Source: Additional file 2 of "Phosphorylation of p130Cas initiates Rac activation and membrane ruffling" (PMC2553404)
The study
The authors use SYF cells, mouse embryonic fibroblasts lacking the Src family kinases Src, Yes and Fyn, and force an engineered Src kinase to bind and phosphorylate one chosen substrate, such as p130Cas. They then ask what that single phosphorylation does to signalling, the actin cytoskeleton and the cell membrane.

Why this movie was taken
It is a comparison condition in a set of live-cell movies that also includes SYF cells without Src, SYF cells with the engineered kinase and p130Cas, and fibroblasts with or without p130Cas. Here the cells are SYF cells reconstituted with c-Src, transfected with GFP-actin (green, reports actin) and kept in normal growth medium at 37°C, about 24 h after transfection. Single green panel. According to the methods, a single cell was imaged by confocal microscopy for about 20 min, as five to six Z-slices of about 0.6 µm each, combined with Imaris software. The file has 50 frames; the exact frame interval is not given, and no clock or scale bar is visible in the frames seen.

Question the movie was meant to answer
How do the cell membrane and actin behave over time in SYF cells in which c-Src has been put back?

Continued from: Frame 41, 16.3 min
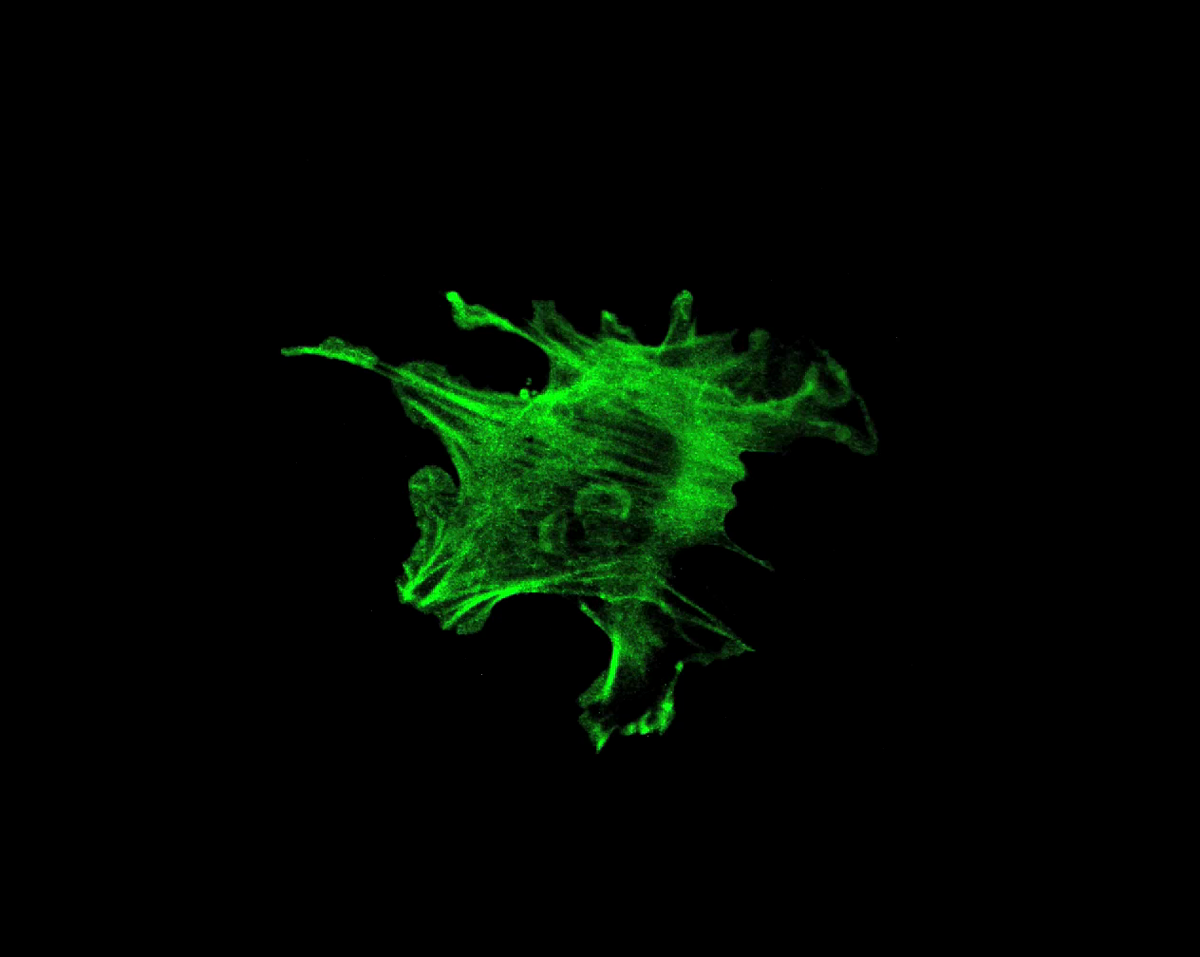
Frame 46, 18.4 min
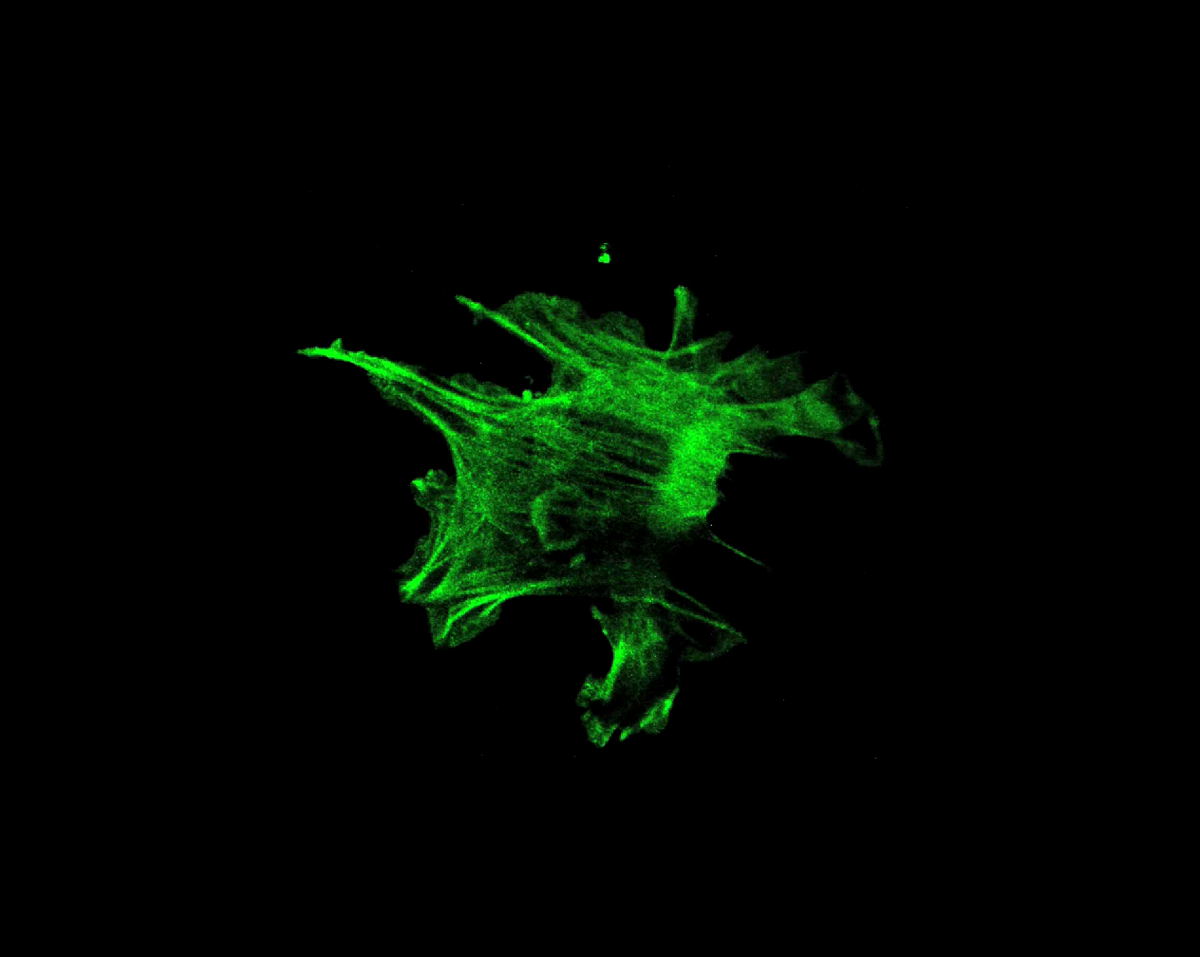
The cell has started a second round of actin ring assembly. The arc inside the nuclear region faded by 16.7 min, and the other arc rounded into a small ring by 17.1 min, then widened into a crescent open toward the nucleus. Re-formation within about a minute fits a self-propagating cycle of assembly and disassembly, as in dorsal ruffles or adhesive actin waves.

Between the crescent, the nucleus and the lower lobe, GFP-actin signal has meanwhile drained to under a third of its 16.3 min level, though neighbouring cytoplasm lost far less. The cell is probably thinning there or lifting out of the imaged slices. Beside this gap, the scalloped edge pulled inward by about a fifth of the nucleus's width and its actin grew denser, suggesting contraction or thickening. In the lower lobe, the cable shortened and dimmed and the rim partly vanished, so tension there may have eased.

Between the long arm and its neighbours, the cell joined separate narrow lobes into one broad sheet. They rounded up, folded into dense ruffles by 17.6 min, then smoothed out, as probable branched assembly pushed the membrane past bundles that stayed aligned. The long arm drew back clear of the image limit from 17.6 min. The far margin's ribbed lobe collapsed to a dense knot, while sheet spread around bundle tips lower down and the upper nuclear-side lobe spread fan-like sheets. The cell keeps remodelling without choosing a front.

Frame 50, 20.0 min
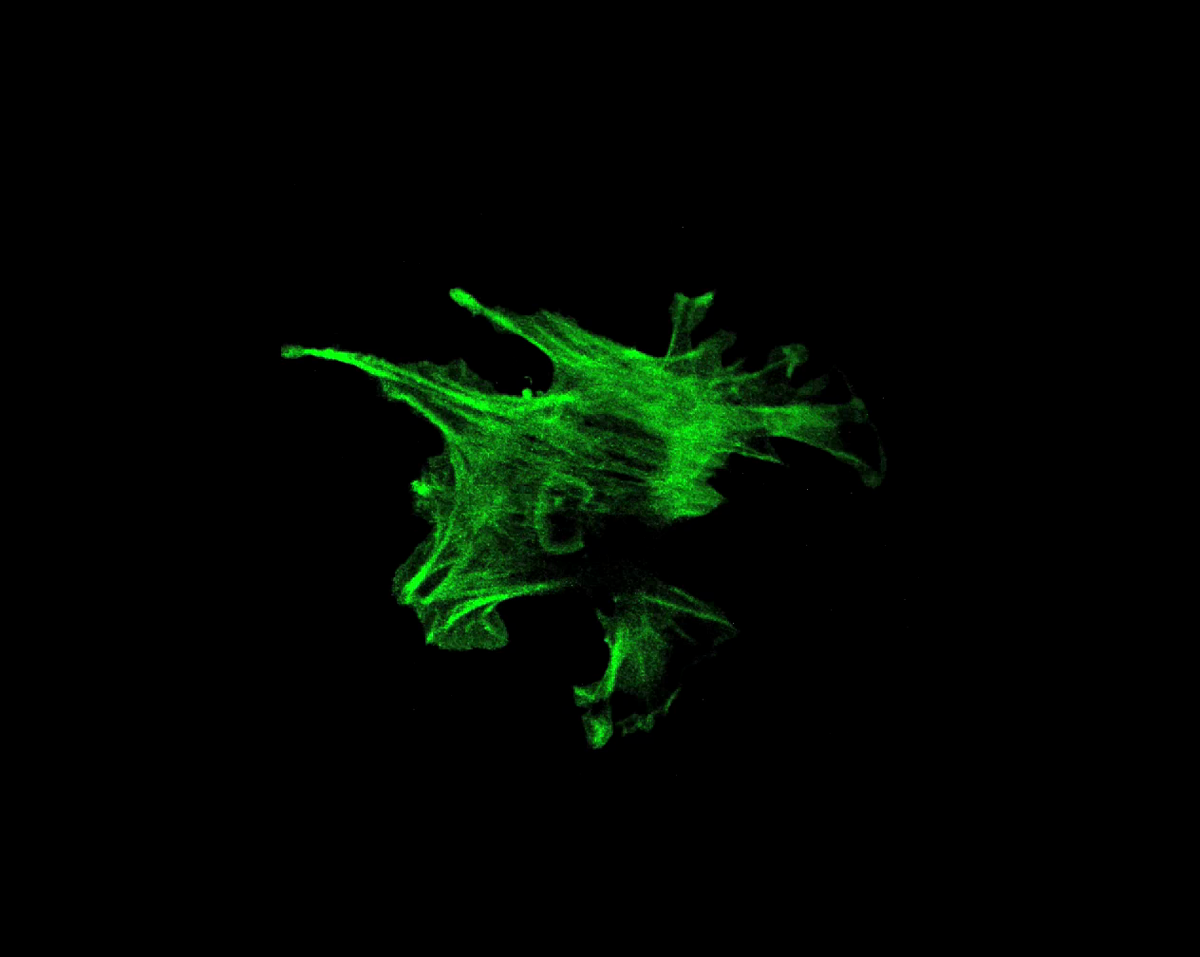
The cell is still cycling at 20 min: it has pulled in its newest sheet while assembling actin elsewhere. The sheet joining the upper lobes withdrew steadily until its bundles formed the edge, as if myosin tension outlasted branched assembly there. The adjacent small protrusion meanwhile widened into a forked, actin-dense tip, sheet advanced around the lower bundle tips of the far margin, and the long arm re-extended to the image limit by 19.6 min.

The second actin ring lengthened and curved almost closed, with a hooked upper end and an inner spot. This supports a self-renewing assembly wave, but whether it runs on the upper or lower surface remains open.

The actin-poor gap between the nucleus and the lower lobe deepened until very little signal was left, and the cable along the concave margin now ends at it. A faint haze still spans it, so the cytoplasm there is probably thin or out of slice rather than broken. Above the gap, the dense actin block pushed out a blunt point while a neighbouring thread vanished by 19.6 min, probably released or retracted. The lower lobe's cable showed no clear recovery and its far rim faded further. Over the movie, this c-Src-restored cell remodels continually without choosing a front, but c-Src's role needs the comparison cells.

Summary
This fibroblast shapes its edge through competition between actin assembly, which pushes membrane out, and contraction against anchored adhesions, which pulls it back. At 0 min the cell was broadly spread, with much diffuse GFP-actin and long spikes on its nuclear side. By 5.7 min it had extended a long arm to the image limit, while its far margin had gone from smooth lobes to a jagged edge with short actin wedges. That margin then cycled: it spread by 8.6 min, withdrew by 11.0, and spread again by 16.3, with a rounded sheet beyond its bundles at 20.0. Meanwhile wedges lengthened into bundles and a thick cable lined the concave margin, probably under myosin tension.

On the nuclear side, most early spikes disappeared, while one lobe advanced from about 7 min into a broad, folded extension. An actin ring opened near the nucleus from about 11 min, split by 15.9 and re-formed from 17.1. From about 16 min the region between nucleus and lower lobe lost nearly all its actin signal, probably by thinning or lifting. The cell never settled on one front.

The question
With c-Src restored, this cell's membrane is highly active: sheets, ruffles and arms extend and withdraw within minutes at several margins independently. Its actin shifts from a largely diffuse signal toward long bundles, alongside transient rings. The frames at 0.0, 5.7 and 11.0 min show the changing edges and growing bundles; those at 16.3 and 20.0 show the rings and the nuclear-side extension.

The movie answers the question partly. Between frames this cell gained and lost about 7% of its area in total, against about 2% in the Src-free SYF companion movie. That fits c-Src raising edge activity, but it is one cell per condition, assumes equal frame intervals, and cannot show that p130Cas is involved. Intervals are not given, so rates are approximate.

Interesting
1. The cell builds repeated actin rings (11.0 to 20.0 min). The first lasted about 5 min and the next formed within about a minute, far faster than podosome rosettes in Src-transformed NIH3T3 cells, which last hours (PMC5765046). Circular dorsal ruffles (PMC4289068) or adhesive actin waves on the lower surface (PMC3206032) fit better. I am confident the rings form, split and re-form, but unsure of their identity. Separate Z-slices or TIRF with integrin, cortactin and Tks5 labelling would test this.

2. Sheets advance and withdraw around persistent bundle tips at the far margin (8.6 to 20.0 min), which stay nearly fixed from about 14 min. Stable adhesions may serve as bases for repeated protrusion. I am fairly confident of the pattern, less so of the mechanism. Imaging paxillin with actin, then inhibiting Arp2/3 or myosin separately, would test it.

3. The nuclear region goes from about three crossing bundles at 0.0 min to six or seven parallel ones by about 13, which then grow denser, perhaps a perinuclear actin cap forming as tension builds. My confidence is moderate to low: focus shifts or light-induced stress could contribute, and the dark gap at 20.0 min shows some actin is thin or out of slice. A nuclear marker, taller Z-stacks and low-light controls would help.

